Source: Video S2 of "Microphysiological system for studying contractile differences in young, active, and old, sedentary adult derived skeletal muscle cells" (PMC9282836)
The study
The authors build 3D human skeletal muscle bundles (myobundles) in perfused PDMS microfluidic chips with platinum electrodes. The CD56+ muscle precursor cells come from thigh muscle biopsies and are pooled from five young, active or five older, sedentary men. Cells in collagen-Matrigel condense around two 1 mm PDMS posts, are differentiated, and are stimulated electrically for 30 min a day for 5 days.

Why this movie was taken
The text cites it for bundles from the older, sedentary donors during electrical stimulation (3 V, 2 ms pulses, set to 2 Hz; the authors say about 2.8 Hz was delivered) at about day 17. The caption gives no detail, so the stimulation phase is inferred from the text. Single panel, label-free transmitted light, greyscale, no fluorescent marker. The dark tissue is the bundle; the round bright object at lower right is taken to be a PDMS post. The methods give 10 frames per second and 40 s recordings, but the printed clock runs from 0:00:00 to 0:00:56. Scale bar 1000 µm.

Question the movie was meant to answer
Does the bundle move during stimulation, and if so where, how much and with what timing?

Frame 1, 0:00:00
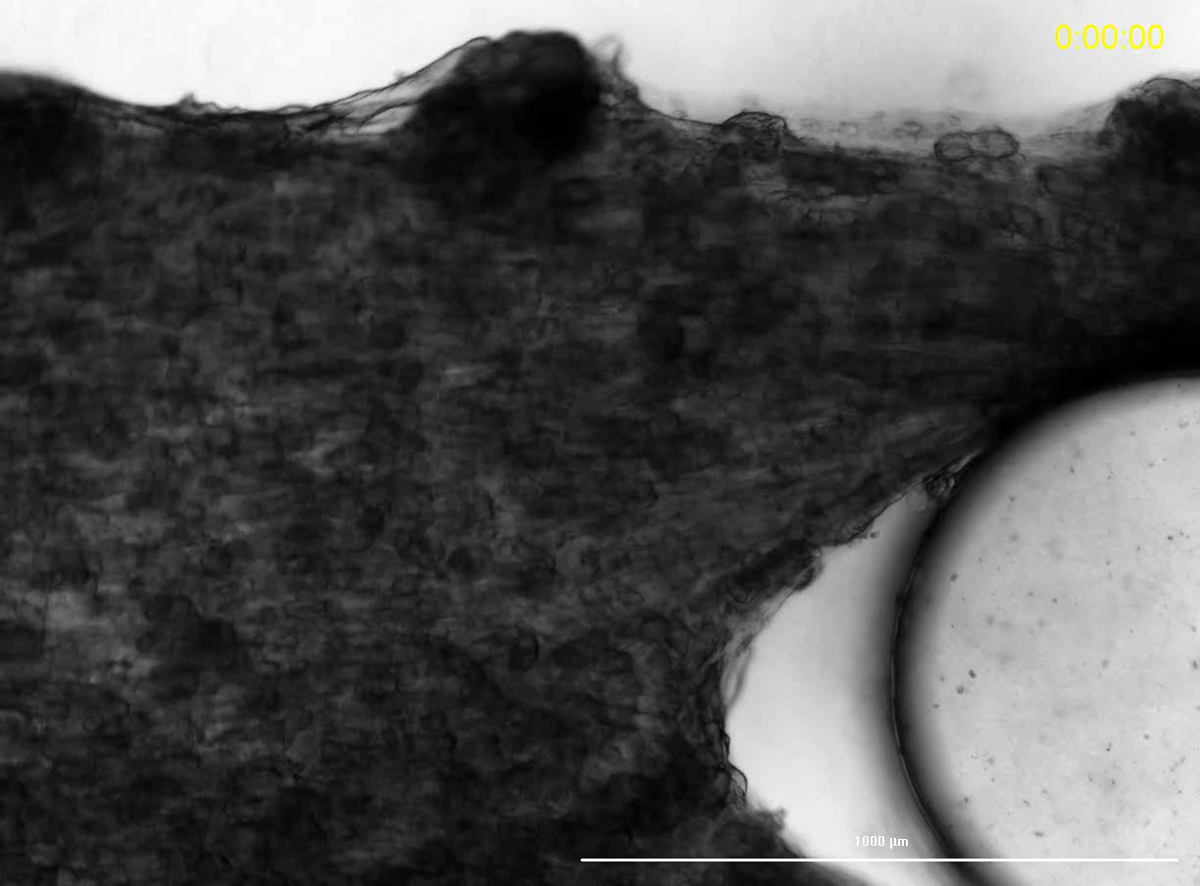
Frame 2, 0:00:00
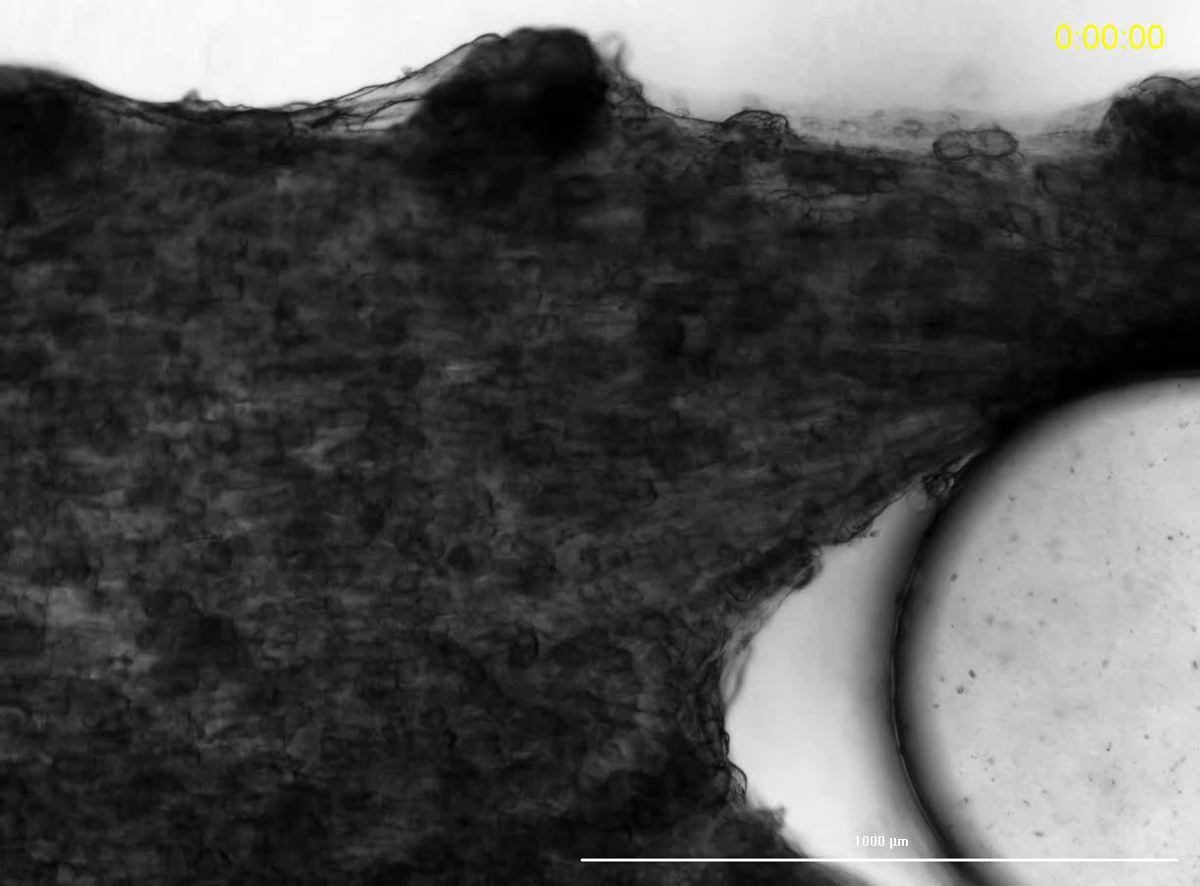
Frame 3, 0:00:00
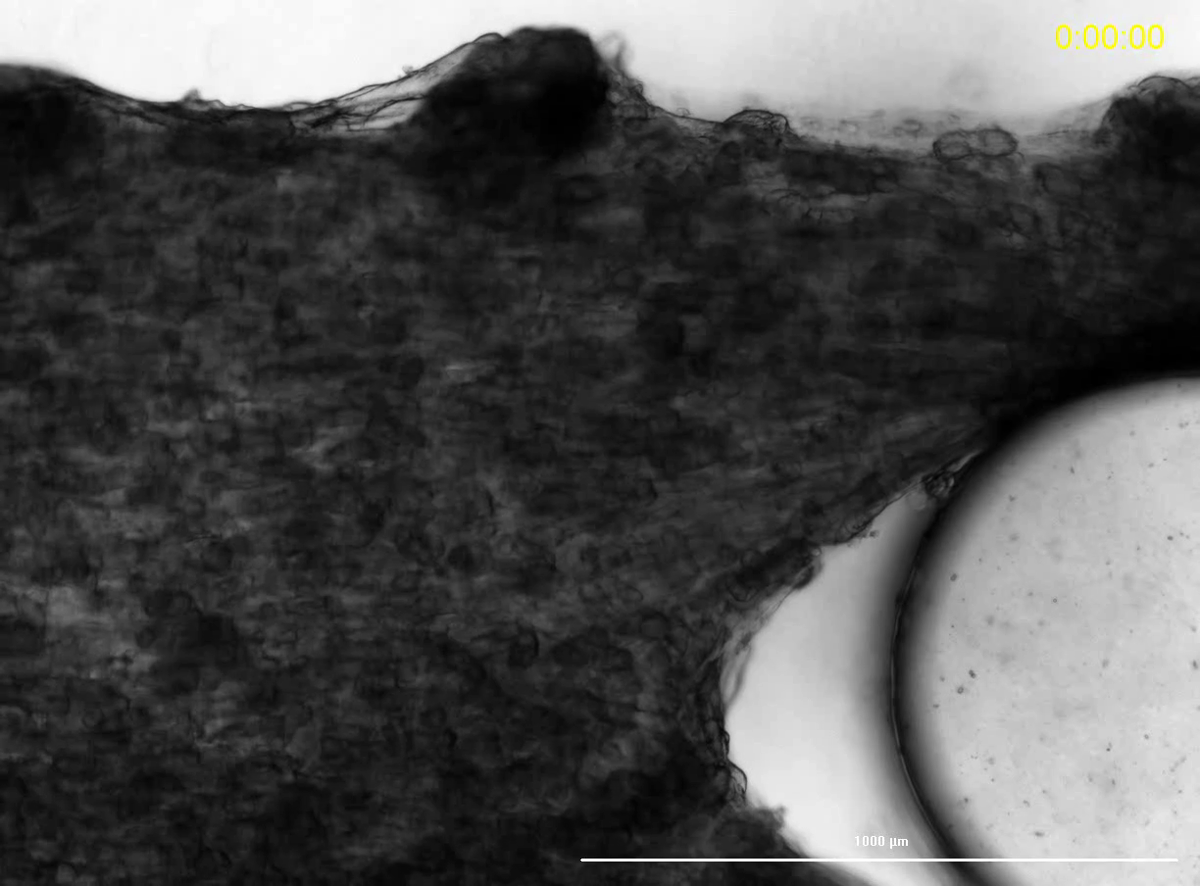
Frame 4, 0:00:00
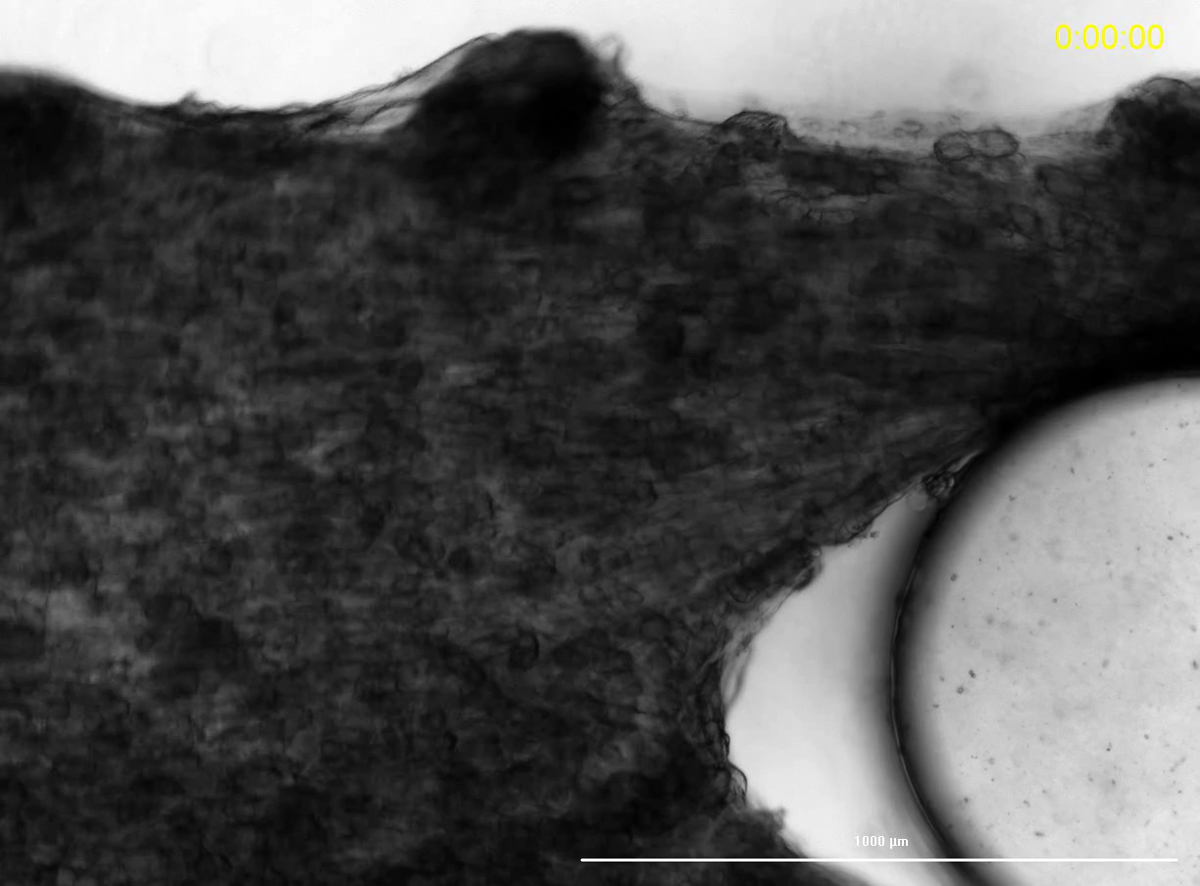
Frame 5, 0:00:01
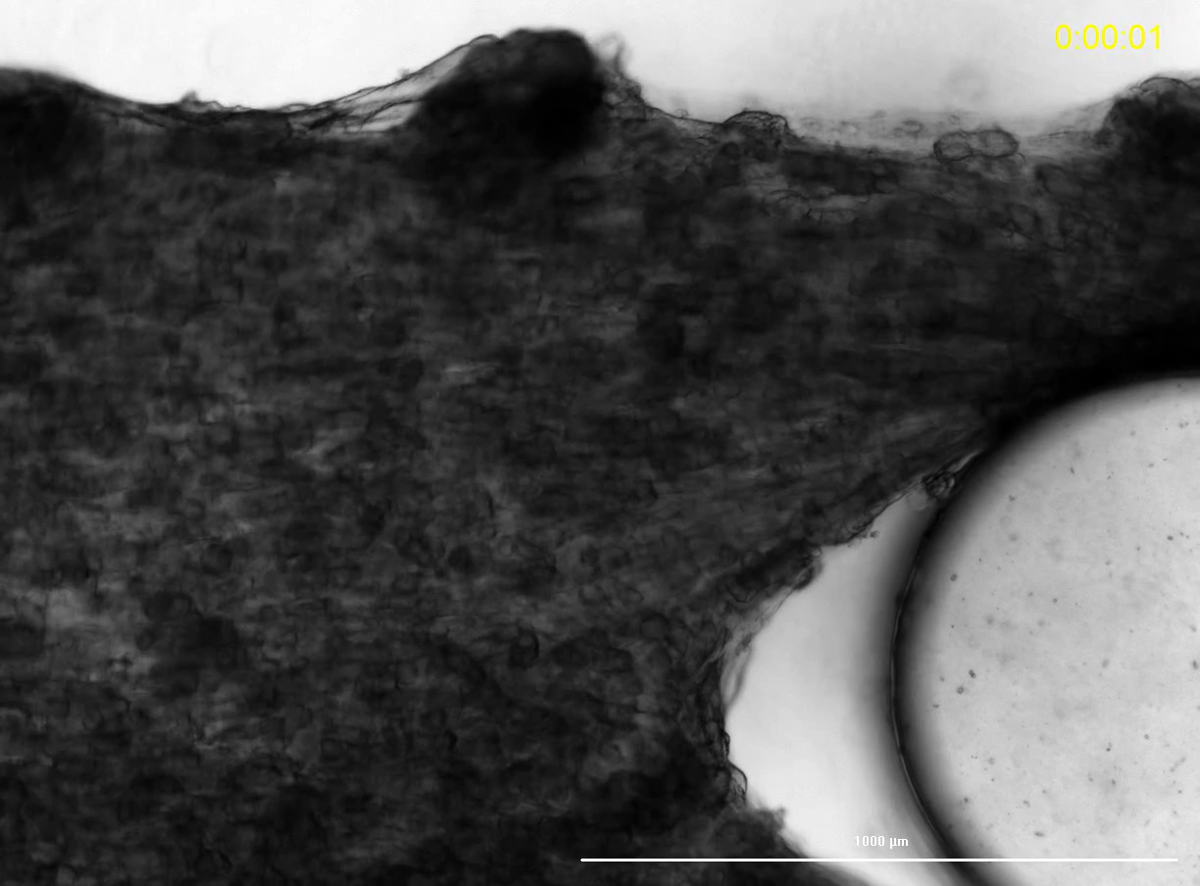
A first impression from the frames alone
The 2 Hz set rate and the 2.8 Hz reported rate may be one rhythm read on two time bases. Twitches recur every 3.57 frames. The clock advances about seven frames per second, which gives about 2 Hz; at the stated 10 frames per second the same cycle is 2.8 Hz. The 389 frames last about 39 s at 10 frames per second, close to the stated 40 s recording, while the clock reaches 56 s. One factor of about 1.4 therefore links the frame rates, the durations and the frequencies. Inference: the stimulator may have delivered its set rate, with 2.8 Hz arising from playback time. This would rescale any twitch kinetics taken from such recordings by the same factor. The clock could instead be the wrong one.

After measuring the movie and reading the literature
The "2.8 Hz" twitches probably ran at 2 Hz
In both of the paper's two movies the lab-grown muscle twitches about 1.98 times a second by the clock printed on the video, close to the 2 Hz the stimulator was set to, so the published 2.8 Hz probably comes from assuming 10 frames a second when the camera took about 7.

What would settle this, raw timestamps or a voltage trace, is not available. The conclusion about true seconds is therefore an inference, drawn from 2 of 2 movies.

The bundles twitch in step with a pacer while the post stays still. Counted in frames the rate is firm: 0.2803 cycles per frame here, 0.2796-0.2798 in Video S1. The printed clock advances about 7.07 and 7.08 frames per second, and on it both bundles twitch at about 1.98 Hz, 1% below the set 2 Hz. At 0.1 s per frame the same twitches give 2.80 Hz. The paper did the latter: Fig S3 labels images "e/0.1 sec until 40 sec" and takes its 2.8 Hz peak from that series. The text concludes that the generator delivered 2.8 instead of 2.0 Hz. The first reader's single factor is real.

Is the clock trustworthy? I used the pacer as an independent metronome. A plain frame counter would fit one constant interval; S1 does not. Frame times read from combined twitch phase fit the ticks of both movies at all four window lengths. Each movie fits its own twitch phase and fails with the other's, and sign-flipped phase never fits (0 of 40). Random surrogates match in 1.1% and 0.2%. Against this, single channels are mixed: overall 15 of 20 variants fit in this movie and 13 of 20 in S1, and one weak channel here fails at every window. The margins are milliseconds. So the clock probably carries real frame times, but this does not fix its scale. That rests on the coincidence a 41% fast clock would need to land on the set frequency. Aliasing is unlikely, because the folded twitch rises fast and relaxes slowly in both movies.

The main file loses frames after about frame 320, nine by the clock; twitch phase does not confirm the number. Kinetics should come from frames 1-320. Methods also mention an oscilloscope check without a value; a real 2.8 Hz trace would overturn this reading.

Biologically the consequence is modest. These two bundles were probably paced at the intended rate during filming. The daily training sessions and the other five stimulated chips were not seen. Displacement sizes do not change. The error is of a familiar kind, and I found no correction.

One side result may matter more: Fig S3A, captioned young active, shows this field, and this movie moves about ten times more than S1. Videos S1 and S2 may be swapped relative to the text.

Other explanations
1. The generator gave 2.8 Hz at 10 fps and the clock runs 1.41x fast (about 0.09). For: the authors' sentence, stated 10 fps, an oscilloscope in Methods. Against: a 41% clock error would have to land within 1% of the set 2 Hz; the clock follows frame-time wander, which is evidence about its source, not its scale; the only 2.8 Hz data shown are FFTs on an assumed 0.1 s axis.

2. Clock is a nominal frame index times a constant (about 0.02). Against: no constant interval fits S1. In the main movie alone a constant interval is just possible.

3. Aliasing, e.g. a true rate near 5.1 Hz on the clock (about 0.01). Against: in 2 of 2 movies the forward-order folded waveform rises fast and decays more slowly. This assumes ordinary twitch shape.

4. Frames lost in encoding create the mismatch (about 0.01). True only after about frame 320 of the main file. It cannot explain 1.41 over frames 1-320 or in S1.

5. Stage or illumination oscillation: rejected, the post is still.

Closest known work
- PMC9282836 (source, opened): nearest. Same: 2 Hz set, 2.8 Hz reported, 10 fps. Differs: attributes the gap to the generator. What is left as new: the 1.41 time-base factor, 1.98 Hz on the printed clock in 2 of 2 movies, and the tick-versus-twitch test.
- PMC13765927 (opened, passages): accident videogrammetry; says a nominal frame rate cannot substitute for verified frame timing. Same error class, so the kind is known.
- PMC10081368 (opened, passages): same group, flight hardware, 3 V, 2 Hz, 2 ms, 30 fps video. No correction in passages read.
- PMC10504373 (opened, passages): same group, repeats 2 Hz; 25 fps planned, no video; no 2.8 Hz in passages read.
- PMC9178357 (abstract only): frame rates for cilia beat frequency; under-sampling, not a mis-assigned interval.
- A search for an erratum found none.

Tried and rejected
- First registration scripts failed on a library argument; redone with a custom cross-correlation.
- Using the late frame loss to choose between time bases: rejected, because clock and tissue lose the same frames. The twitch phase also does not confirm the count of 9.
- Using twitch duration to choose: not attempted; a 1.4x change lies within plausible human twitch kinetics (established knowledge).
- Post-circle fit for spatial scale: poor in the main movie (residual 8.6 px). S1 gave a radius of 306 px, about 1.03 mm diameter against the scale bar, consistent with a 1 mm post.
- Twitch phase across frames 335-378 is ambiguous on unwrapping and was not used.
- Single-channel tick tests are mixed and are reported as evidence against; main left-bundle dx fails at every window.

